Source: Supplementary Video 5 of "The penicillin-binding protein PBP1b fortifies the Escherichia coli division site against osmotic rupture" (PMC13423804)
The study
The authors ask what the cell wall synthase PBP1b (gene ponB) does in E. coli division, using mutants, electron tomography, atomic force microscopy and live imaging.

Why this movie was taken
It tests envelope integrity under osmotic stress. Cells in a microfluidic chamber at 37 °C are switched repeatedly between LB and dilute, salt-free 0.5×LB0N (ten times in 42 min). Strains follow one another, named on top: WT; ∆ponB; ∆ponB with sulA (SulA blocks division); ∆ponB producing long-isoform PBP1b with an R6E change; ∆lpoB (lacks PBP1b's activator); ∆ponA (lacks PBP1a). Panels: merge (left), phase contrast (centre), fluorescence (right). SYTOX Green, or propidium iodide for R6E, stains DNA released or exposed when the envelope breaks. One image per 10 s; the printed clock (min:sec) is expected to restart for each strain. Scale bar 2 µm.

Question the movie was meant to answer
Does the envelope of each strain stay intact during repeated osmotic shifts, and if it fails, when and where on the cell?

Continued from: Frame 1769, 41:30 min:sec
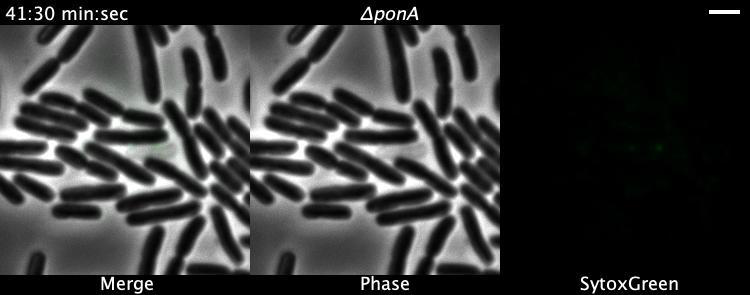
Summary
E. coli holds turgor with its peptidoglycan sacculus, which must stay closed while midcell wall is built and split. Dilute medium draws water in: intact cells lengthen within about 30 s and shorten on return to LB. Wild-type cells (to 42:00) grew, divided and recovered repeatedly, without a fully visible cell lysing. ∆ponB cells grew and notched, then failed one after another from 14:20; a deeply constricted cell burst at 38:20–38:50. With SulA, ∆ponB cells elongated without constricting, and only one stalled rod leaked, from 32:40. R6E cells failed from 10:30, two of them beside midcell, with further leaks by 41:00. A strain the background does not list, M46L (expected to make only the long isoform), stayed intact to 41:50. ∆lpoB lost a minority of cells, the first by 14:40. ∆ponA lost one, at 18:30–19:00, while its constricted cells withstood swelling. Losing PBP1b thus appears to expose dividing cells most, probably because septal synthesis no longer keeps pace with splitting.

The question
The movie answers much of it. Whether envelopes hold is clear: wild type and M46L stay intact in full view, ∆ponA and ∆lpoB mostly do, and ∆ponB and R6E fail repeatedly. When is clear too: failures are spread over many cycles, but most that can be timed fall in the two-minute dilute period, often within 30 s of the switch (∆ponB 14:20, 34:50, 38:50; R6E 10:30, 23:00; ∆lpoB 14:40; ∆ponA 19:00). Where is only partly shown. Midcell blebs, protrusions or DNA plumes (∆ponB 19:20, 28:50; R6E 10:30, 12:00; ∆lpoB 14:40) and SulA protection favour septa, but most breaches are unresolved, and some failing cells had no visible constriction. Few cells, one field per strain and cells leaving view prevent reliable lysis rates.

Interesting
First, cells fail in two ways. Some empty into ghosts; others take up dye but stay phase-dark (∆ponB and R6E, to 42:00), even one R6E pair that first expelled nucleic acid. Breach size, or inner-membrane leakage behind a closed wall, may decide which. The two outcomes are clear, the cause a guess. Cytoplasmic and periplasmic fluorescent proteins of different sizes, imaged together, would test it.

Second, loss of osmotic response can precede or accompany dye entry or emptying. Two ∆ponB rods no longer shrank in LB at 28:20, before one showed SYTOX and the other greyed, and R6E rods stayed long in LB as propidium iodide appeared. The stalled SulA rod differs: it had stopped growing but still swelled and shrank. Small-solute leakage may come first in dividing cells. Confidence is moderate, and low for the exact order. A membrane-potential or ATP reporter with one-second imaging would order the events.

Third, some R6E and ∆lpoB cells fail without a clear constriction. New poles may remain weak after division, a low-confidence guess. Tracking pole age with a fluorescent D-amino acid pulse and locating each breach would test it.

